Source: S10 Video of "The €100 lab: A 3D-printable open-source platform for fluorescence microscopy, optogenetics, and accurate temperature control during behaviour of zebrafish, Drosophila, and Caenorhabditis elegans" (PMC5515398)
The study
The authors build FlyPi, a low-cost 3D-printed set-up with a Raspberry Pi camera and programmable LEDs, and test it in microscopy, behaviour, optogenetic and temperature-control experiments.

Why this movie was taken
It is part of the optogenetics tests. An adult Drosophila expresses the red-light-activated channel CsChrimson in the gustatory circuit (GMR86A08-Gal4/UAS-CsChrimson) and was raised on food with all-trans retinal. The back of its thorax is glued to a cover slide with nail varnish; the limbs can move freely. A ring of 12 LEDs around the camera objective, about 2 cm above the fly, gives full-power red light for 1 s at a time, separated by 2-s intervals. Single view, shown in greyscale; no fluorescent marker is imaged. For analysis, video taken at 42 Hz was converted to greyscale and background-subtracted to limit the light artefact; whether this file is the subtracted version is not stated. No clock or scale bar; playback speed is not given.

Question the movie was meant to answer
Does the fly's behaviour change with the red light, and if so, which body parts move and when?

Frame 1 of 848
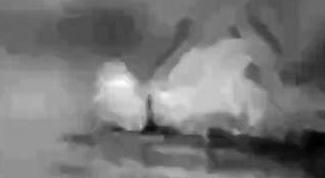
The subject is a feeding circuit wired for remote control. In a normal fly, sugar touching taste bristles on the legs or labellum excites gustatory receptor neurons, which project to the subesophageal zone of the brain; circuits there drive proboscis motor neurons, whose muscles lift the rostrum and extend the haustellum and labellum. Here, GMR86A08-Gal4 puts CsChrimson into part of this gustatory circuit. With retinal from the food, the channel opens in red light and lets in cations, depolarising the neurons without any tastant. From other work on activating the taste pathway, the expected output is proboscis extension, and the 1-s pulses test whether it follows the light. Leg movement, or a startle at the light itself, would need separating from that.

The fly is held by its thorax on its back, so its ventral side and legs point away from the support. The smaller rounded mass is probably the head, joined at a narrow neck to the larger thorax and abdomen, with leg segments raised above the body. No extended proboscis stands out from the head, so the mouthparts look retracted, consistent with an unstimulated circuit. One coarse frame cannot show whether the legs are moving or whether the LEDs are on.

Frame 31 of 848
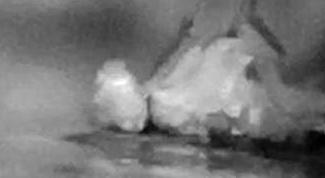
The feeding circuit gives no motor output over this stretch. The head keeps its outline and no proboscis emerges from it, so the muscles that lift the rostrum and extend the haustellum have probably not been recruited. The legs hold the same angles above the body, with no stepping, kicking or grooming sequence, although they are free to move. The apparent reshaping of the thorax and abdomen is image detail sharpening, not a body movement.

Scene brightness shows no clear step that would mark a red pulse, so this is most simply a baseline with CsChrimson closed and the gustatory neurons near rest, though background subtraction could hide a pulse. If the light is in fact off, the stillness is useful: a fly that is not struggling spontaneously makes any later movement locked to a pulse easier to attribute to the light, whether through CsChrimson or a visual startle.

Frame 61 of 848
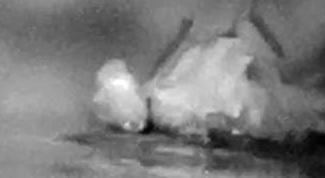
The fly stays at rest, and its feeding motor programme remains silent. The head keeps its outline and its position against the neck, with no rostrum or haustellum swinging out, and the raised legs hold their joint angles. Small differences along the head and abdomen are no larger than the flicker between neighbouring frames, so they do not count as twitches.

A held posture is not an inactive nervous system: leg motor neurons and passive joint stiffness probably both keep the limbs in place, while the proboscis stays folded because its extensor muscles are not being driven. If the file keeps the 42 Hz recording rate, the quiet stretch so far lasts about 1.4 s, which would fit inside one 2-s gap between pulses. CsChrimson is therefore probably still closed, but with no visible light cue, this stillness cannot yet be read as a failure to respond.

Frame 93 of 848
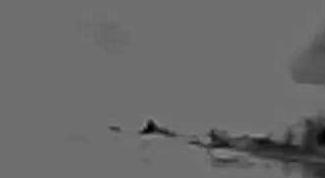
The fly breaks its rest with a leg movement, and then the red pulse probably arrives. The legs and head hold still until about frame 77. By frame 82 the oblique leg segment nearest the head has left its position, the rear segment has shifted, and a pale limb or body contour bulges in between, so leg motor neurons have probably fired. The head keeps its outline, with no proboscis emerging.

At frame 82 the scene still has its resting brightness, so this movement seems to precede the light. It may be spontaneous, which would weaken the earlier view of a fly that does not struggle, unless onset falls within the unresolved moments around it.

At frame 93 the view is almost uniform, as expected if LED light saturates the camera. CsChrimson should now be opening and depolarising its neurons, but the flood hides the fly, so proboscis extension cannot be judged. Such an obvious flood also makes a hidden earlier pulse unlikely, supporting the light-off baseline.

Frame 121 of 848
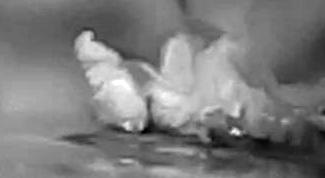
The feeding motor programme is now running: the fly has extended its proboscis, the output expected if CsChrimson drives the gustatory circuit. The outline of a long, extended structure is already there at frame 95 while the glare is still clearing, and by frame 99 its joints show: most likely rostrum and haustellum tipped by the labellum, with small lobes near the base that may be maxillary palps. The flood began just after frame 81, so extension took at most about 0.3 s at 42 Hz; its true latency lies under the flood.

The proboscis stays out at nearly constant reach through frame 113, suggesting sustained motor neuron drive rather than a single twitch. From frame 115 its distal part bends, and by frame 121 the tip is drawn in and more upright, with the light still on because contrast has not yet collapsed. This is a flexion under continued illumination, so drive may be weakening or the haustellum may be cycling.

The legs also move, with a limb sweeping near the neck and the rear leg changing posture. Arousal or startle may contribute, but directed proboscis extension favours the feeding pathway.

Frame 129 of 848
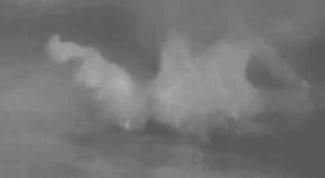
The feeding motor programme is still active: the proboscis reaches outward again after the flexion at frame 121. In the low-contrast frames 123–127 it remains faintly extended, and by frame 129 its distal part, probably haustellum and labellum, has swung forward, away from the thorax. Proboscis motor neurons are therefore probably cycling or readjusting their drive.

The sudden loss of contrast between frames 121 and 123 probably marks light-off, with the camera still adapting. Counted from an onset between frames 81 and 83, that gives about 1 s at 42 Hz, compatible with one pulse. Extension therefore outlasts the light by at least about 0.15 s. In cell recordings Chrimson, the parent channel, closes with a time constant of about 25 ms (PMC5931537), so lingering circuit activity or the muscles themselves are likelier causes than the channel staying open.

A rear limb now arches clear of the body with its tip pointing rearward, so leg activity probably continues too, whereas the upright limb near the thorax holds its position. The slender limb by the neck is no longer visible, but low contrast may hide it.

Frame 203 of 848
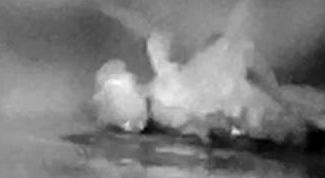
The feeding motor programme switches off after the light: the fly still holds its proboscis partly out at frame 135, has withdrawn it by about frame 141, and does not extend it again through frame 203. Only a small rounded lobe remains at the head's tip, probably the folded mouthparts. That is roughly 0.45 s from light-off to folded at 42 Hz. The simplest reading is that CsChrimson has closed, gustatory drive has dropped, and the rostrum and haustellum have refolded; in other work the main rostrum retractor motor neuron pulls in both segments (PMC7316511).

The legs do not return to rest. A front leg bends over the head at frames 137–143, while the proboscis is still withdrawing, and reaches forward again around 151, 169, 181 and 193; between reaches it stands upright or folds against the thorax. At 203 it is upright, with pale oblique segments raised above the body. Leg motor activity therefore outlasts proboscis extension, probably as lingering arousal or struggling against the tether. This separation strengthens the case that extension follows the light, while leg movement is less specific.

The roughly 80 frames since the presumed light-off make about 1.9 s, fitting a 2-s gap.

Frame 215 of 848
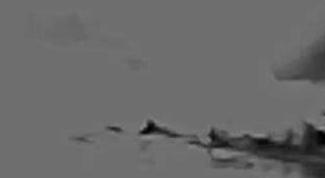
The gustatory circuit is probably being driven again: a second red pulse begins just after frame 203, the field being fully flooded by 205, so CsChrimson should be reopening and depolarising its neurons. The proboscis was folded at frame 203, giving this pulse a clean starting point, but the flood now hides the head and limbs, so neither extension nor its absence can be reported. The dark patches growing from frame 211 to 215 are the shadowed gaps beneath the body returning as the camera adapts, not legs or mouthparts moving.

The two floods start about 122 frames apart, or 2.9 s at 42 Hz. This fits the 3-s cycle and the earlier light-off reading; if the cycle is exactly 3 s, the file runs at about 40–41 frames/s. The leg movement visible at the very end of the first baseline came just before or right at light onset, and its cause remains open.

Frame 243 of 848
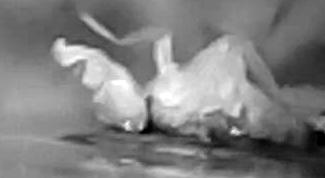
The gustatory circuit drives the feeding programme a second time. The proboscis was folded just before this pulse, yet its extended outline shows through the fading glare at frame 217 and is clear at 219, so it came out within about 0.3–0.4 s of light onset. Repetition from a retracted start makes coincidence less likely and supports CsChrimson as the trigger, although only a fly without retinal or the channel could exclude a response to the light itself.

The rostrum and haustellum stay extended through about frame 239 with little change, suggesting sustained motor neuron drive. By frame 243 the tip has drawn back slightly and hooked, much like the flexion late in the first pulse and at a similar time after onset; the light is still on, because contrast has not yet collapsed.

The legs nearest the neck behave differently: between successive views they fold toward the neck, straighten, and at frames 239 and 243 stretch a slender distal segment above the head. The rear leg largely holds its posture. This front-leg activity may be struggling, startle or reaching, running alongside the steadier proboscis output.

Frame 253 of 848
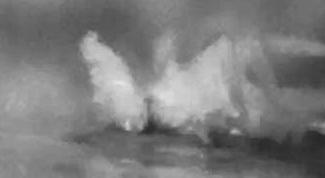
The feeding motor programme begins to shut down as the second red pulse ends. The abrupt loss of contrast between frames 243 and 245 probably marks light-off, giving a pulse of about 0.8–1 s at 42 Hz. A faint proboscis is still outstretched at frame 245. Its tip then draws steadily back toward the head, and by frame 253 the proboscis is short and more upright, but not fully folded.

This retraction, visible over about 0.2 s, fits CsChrimson closing, excitatory drive to the proboscis motor neurons fading, and retractor muscles or elastic recoil refolding the rostrum and haustellum. The delay could include channel closure, persistent circuit activity and muscle relaxation. The first pulse was also followed by a brief carry-over, so proboscis position now appears tied to light-off as well as light-on.

The rear leg has changed posture, with a pale limb now raised behind the abdomen, so leg activity continues. The slender front-leg segment is no longer visible, though low contrast may hide it.

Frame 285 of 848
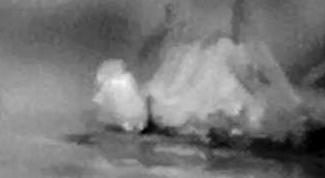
The feeding motor programme completes its shutdown, so the second pulse ends as the first did, with the proboscis folded. Most of the remaining retraction occurs by frame 258, and after frame 264 only a small lobe stays at the head's tip. Counted from the presumed light-off at frames 243–245, refolding takes about 0.3–0.5 s at 42 Hz, similar to the first pulse. This repeat fits CsChrimson closing and proboscis motor drive fading. No further extension follows through frame 285, so the circuit does not appear to keep firing the programme by itself.

The legs run on a separate schedule and then wind down. A rear leg is bent into an arch by frame 255 and largely holds it until the mid-270s. A front leg arches over the head at frame 259 and lifts at 261, then folds back against the thorax. A slender dark segment above the abdomen swings upright between frames 269 and 273, and another stands near the neck from about 277. From about frame 281 the limbs barely change, so the leg circuits' arousal or struggling probably fades within about a second of light-off.

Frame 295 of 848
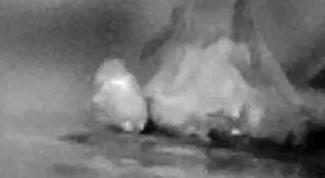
The feeding motor programme stays off and the legs have nearly settled. The mouthparts remain a small folded lobe at the head's tip, with no new extension. Frame 295 is about 1.2 s after the presumed light-off, still within the 2-s gap, and this continued silence fits CsChrimson having closed.

Overall limb movement is back at the level of the opening rest. The one clear change is in the rear leg between frames 287 and 289: its arch had closed over a small gap behind the abdomen, and the gap then opens at the top, leaving a rounded pale lobe, perhaps a folded leg joint, separate from the oblique rear limb. That limb looks straighter by frames 293–295, probably because leg motor neurons have made a small extension at one joint, although overlapping legs could give a similar view. The slanting segment near the neck is held in place. This is an isolated postural adjustment, not continued struggling, so the legs can fall quiet between pulses just as the proboscis does.

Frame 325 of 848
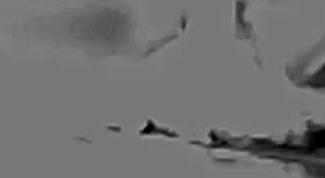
The feeding circuit stays silent through the rest of the dark gap, and then a third red pulse begins between frames 323 and 325, when the flood returns. Up to frame 323 the mouthparts remain a folded lobe at the head's tip, so this trial also starts from retraction. The legs have stayed quiet too: the slanting segment near the neck and the rear limb essentially hold their posture, so any later leg movement will stand out against rest.

CsChrimson should now be opening, but the head is lost in the flood, so extension cannot be judged. The darker leg segments that still show keep their pre-pulse positions, so no large startle of these limbs has appeared yet, although the light is at most two frames old.

The three onsets are evenly spaced, about 121 frames apart. With a 3-s cycle that is about 40 frames/s, so earlier durations given at 42 Hz are slightly short, by about 4%.

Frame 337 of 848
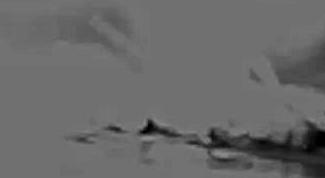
The feeding programme and the legs have both probably responded to the third pulse. CsChrimson should be open throughout. At frame 335 only the shadows beneath the body and part of the rear limb show. At frame 337, as contrast begins to return, a faint pale edge runs outward well beyond the folded head, where an extended proboscis would lie. If that reading is right, the rostrum and haustellum came out within about 0.3 s of onset, but the glare still hides their form.

The slanting segment that stood near the neck is gone from its place, and a pale, straight segment leans the opposite way, over the head. It lies above the proboscis edge, so it is most likely a front leg swung forward. The dark leg segment in front of the rear limb has also left its position, and the rear limb's outline has changed, although low contrast may hide some parts.

These legs were quiet before the light, so a change within about 12–14 frames of onset (roughly 0.3–0.35 s) makes purely spontaneous struggling less likely. Visual startle and spread from the gustatory circuit to leg motor circuits both remain possible.

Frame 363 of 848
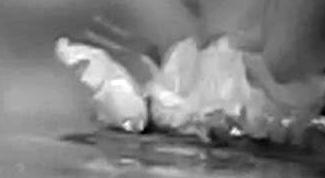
The gustatory circuit drives proboscis extension for a third time. The proboscis, folded at frame 323, has its full extended outline at frame 339, within about 0.4 s of light onset, and the rostrum and haustellum stay extended through frame 363. Three extensions from a folded start, one per pulse, strengthen the link to the light and probably to CsChrimson.

The legs move faster and less steadily. Around frames 354–359 a front leg appears to reach across the base of the head, while the proboscis dips slightly, perhaps pushed by it. By frames 361–363 slender segments are raised above the head again and the proboscis has lifted, its tip drawn back as it was late in the first two pulses. The rear leg opens into an arch at frames 353–357, then changes posture by 363. This could be struggling or a grooming-like reach.

No contrast loss marks light-off yet, so retraction has not clearly begun.

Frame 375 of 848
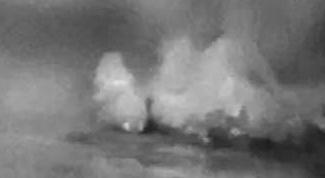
The feeding motor programme shuts down for a third time as the red pulse ends, so proboscis position again follows the light. The fly still holds the rostrum and haustellum out at frame 365, when the scene dims sharply, and contrast collapses by frame 367; together these place light-off at about frame 364–365, roughly 1 s after onset. A faint extended proboscis remains at 367. It shortens from frame 369 and by 375 is a blunt, upright stub, not yet fully folded.

Most of the withdrawal takes about 0.25 s at roughly 40 frames/s, much like the second trial. CsChrimson is probably closing and proboscis motor drive falling, while retractor muscles refold the joints. The similar time course suggests a repeatable release from drive, although low contrast blurs its exact start.

The slender leg segments above the head at frame 363 are only faint at 365, but the same frame is dimmed, so their disappearance cannot be separated from the light going off. The rear limb's outline also changes, but its posture is too indistinct to score.

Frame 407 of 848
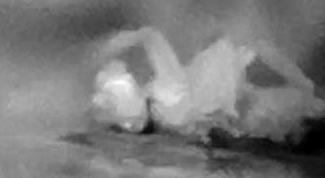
The fly finishes folding its proboscis while a front leg starts a repeated up-and-down reach, so feeding and leg motor outputs separate again after the third pulse. The stub at frame 375 is a small lobe by about frame 377–380, some 0.3–0.4 s after light-off. It stays folded through frame 407, which fits CsChrimson having closed and proboscis drive having fallen.

The front leg first arches over the head at frame 383. Its distal segment then lifts at about frames 385, 391, 399 and 405 and lowers over the head in between, a cycle of 6–8 frames or roughly 5–7 Hz at 40 frames/s. This suggests alternating flexor and extensor drive from leg circuits in the ventral nerve cord. The leg appears to pass clear of the mouthparts, so struggling or air-stepping seems likelier than grooming. The rear leg opens into an arch by frame 387 and largely holds it, so the limbs are not all moving together.

This activity runs without the light, probably as lingering arousal or spontaneous effort against the tether.

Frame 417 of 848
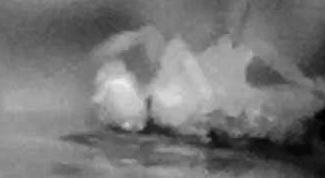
The fly's front legs keep up their fast, stepping-like rhythm in the dark, while the feeding programme stays off. At frame 407 a front leg stands upright and arches over the head. By 409 a folded, triangular leg lies against the thorax, while a fainter leg behind it lifts its distal segment high. The upright form is back by 411–415, and the folded leg with a fainter arch behind it by 417. Two legs can be seen at once at 409 and 417, so left and right front legs may be taking turns, though one leg could also be rising and falling in front of the other.

The lifts still recur every 6–10 frames, about 5–6 Hz at 40 frames/s. Other work places such rhythms in ventral nerve cord circuits; here they probably drive struggling or air-stepping. The middle segments also shift, but the rear leg largely keeps its arch.

The mouthparts remain folded about 1.3 s after light-off, so vigorous leg drive alone does not recruit proboscis extension.

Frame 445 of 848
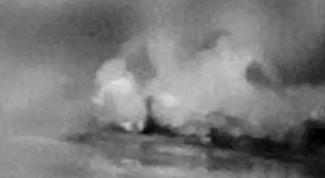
The fly keeps driving its legs while the feeding programme stays off, and the movement now extends to the rear leg. The front-leg rhythm runs on: the distal segment lifts above the head at about frames 421, 427 and 433 and lowers in between, every 6 frames or so, near 6–7 Hz at 40 frames/s. After about 435 the regular lifting breaks up.

From 437 the arching distal segment is lower until, by 445, it meets the folded mouthparts in this view. A grooming-like touch is possible, though depth is unresolved and struggling would look similar. The rear leg, steady until 433, narrows its arch at 435–437, opens it again at 439 and loses it at 443, so leg drive has probably spread or shifted to it.

No proboscis emerges and no flood has appeared, so CsChrimson is probably still closed; equal spacing predicts the next pulse about now.

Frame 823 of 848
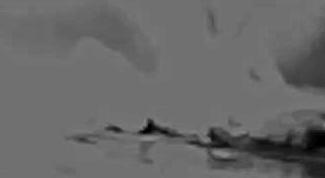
The gustatory circuit drives the feeding programme through three more red pulses, beginning near frames 446, 568 and 690, and a seventh has begun near frame 810. Each of the three ends in full extension, but the proboscis now comes out later. When the glare clears, about 0.35–0.45 s after onset, it is only a blunt, upright stub (frames 461–465, 583–589, 705–707), whereas in the first three pulses it was already out. It is fully extended by about 477, 597 and 713, roughly 0.75, 0.7 and 0.6 s after onset, and is still out when each light ends. Partial habituation is possible. So is competition from the legs: a front leg is repeatedly reaching over the head in the gaps before pulses 4–6 and meets the mouthparts at 567 and 685.

Release also changes. After pulses 4 and 5 the proboscis folds within about 0.5 s. In pulse 6 it stretches further and straighter, is held for about 0.3 s after light-off near 730, and is not folded until about 769, nearly 1 s after light-off. That far exceeds the roughly 25-ms closure of Chrimson (PMC5931537), so drive probably persists in the circuit or retraction is weak. The legs meanwhile fall still late in the pulse and stay quiet to 809.

At frame 823, some 0.3 s into the seventh pulse, a faint edge rising beyond the folded head suggests that the proboscis is already extending, quickly again after this rest.

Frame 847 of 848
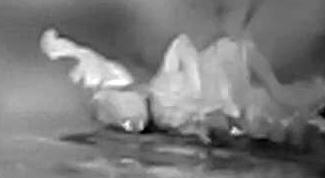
The gustatory circuit still drives full proboscis extension at the seventh pulse. The rostrum and haustellum are outlined in extension at frame 825, within about 0.4 s of an onset near frame 810, and the tip holds its position from about 831 through 847. That is about 0.4–0.5 s of steady output, fitting sustained proboscis motor drive while CsChrimson stays open. The proboscis was folded just before this pulse, and its quick appearance resembles the first three pulses rather than the slower fourth to sixth, so the slowing was reversible. No contrast loss marks light-off, so the movie closes with the proboscis extended.

The front legs, still before this pulse, are active again. A slender segment flicks out over the head on several frames between 831 and 845, then is gone by 847, when a near leg stands folded against the thorax. A dusky band now crosses the proboscis base, probably that moving leg or its shadow, since the tip has not shifted. The rear leg keeps its arch.

Across all seven pulses, proboscis extension is the consistent response to light; leg movement also occurs in the dark. Only no-retinal or no-channel controls could show that CsChrimson causes it.

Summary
In a normal fly, taste input passes through subesophageal zone circuits to the motor neurons that unfold the proboscis. Here, CsChrimson in GMR86A08 neurons should let red light replace the tastant. The fly rested with its proboscis folded until about frame 79. Light came on near frames 82, 204, 324, 446, 568, 690 and 810 and went off about 40 frames later in the first six pulses; the file ends during the seventh. A 3-s cycle gives about 40 frames/s, so each pulse lasts 1 s. The first leg movement, at frame 81, falls right at first onset.

The fly extended its rostrum and haustellum in all seven pulses. In pulses 1–3 and 7 the proboscis was already out as the glare cleared (frames 95, 217–219, 337–339 and 823–825), within about 0.3–0.4 s of onset. In pulses 4–6 it was still a blunt stub then and was fully out only at about frames 477, 597 and 713, 0.6–0.75 s after onset. It folded within about 0.3–0.5 s of light-off after pulses 1–5, but took nearly 1 s after pulse 6 (to about frame 769). The legs moved in light and in most dark gaps, including front-leg lifting at about 6 Hz at frames 383–433, but were still at frames 281–323 and from about 740 to 809.

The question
Yes, behaviour changes with red light: the proboscis extends during every pulse and folds between them. Frames 1–81, 203, 323, 445 and 809 show it folded before a pulse; frames 95–113, 219–239, 339–363, 477–485, 597–607, 713–729 and 827–847 show it out in light; frames 129–141, 245–264, 367–380, 493–505, 613–630 and 743–769 show withdrawal after light-off. The legs are less specific. When they had been quiet (before pulses 1, 3 and 7) they became active around light onset, but they also move for seconds in the dark.

The movie answers clearly which part follows the light and roughly when. It answers cause only partly, because it includes no no-retinal or no-channel control for a response to the light itself. Onset flooding hides true latency in the fast pulses, leaving about 0.3–0.4 s as an upper bound.

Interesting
1. *Slower extension in pulses 4–6.* Extension lags by a further 0.2–0.4 s, then is fast again at pulse 7. The slow pulses follow vigorous leg movement, with a front leg over the mouthparts at frames 445, 567 and 685; pulses 1, 3 and 7 follow quiet legs. Pulse 2 is an exception, fast despite earlier leg activity. Competition between motor programmes, obstruction by a leg or partial habituation could explain it. Confidence: high that it occurs, low on cause. Test: many pulses with and without legs, at varied intervals.

2. *Extension outlasts light.* Folding lags light-off by about 0.3–0.5 s, and by nearly 1 s after pulse 6, when the proboscis was stretched furthest. In cells, Chrimson closes in about 25 ms (PMC5931537), so persistent circuit activity, slow muscle relaxation or weak retractor drive are likelier. Confidence: high for the lag, low for its source. Test: direct motor neuron activation and calcium imaging. A related late flexion of the distal proboscis under light (frames 115–121, 243, 361–363) appears only in pulses 1–3, so it is not a fixed response to pulse length.

3. *Leg activity after stimulation.* The legs were still for 2 s before the first pulse, then moved in several dark gaps. In other work, activating sugar neurons makes walking flies return to the place of stimulation (PMC10281513); this could be a tethered counterpart, or struggling. Against a simple after-effect, the legs stayed still after pulse 6. Confidence: low, from one fly with a short baseline. Test: long baselines, no-retinal siblings, limb tracking, and activation on a ball.

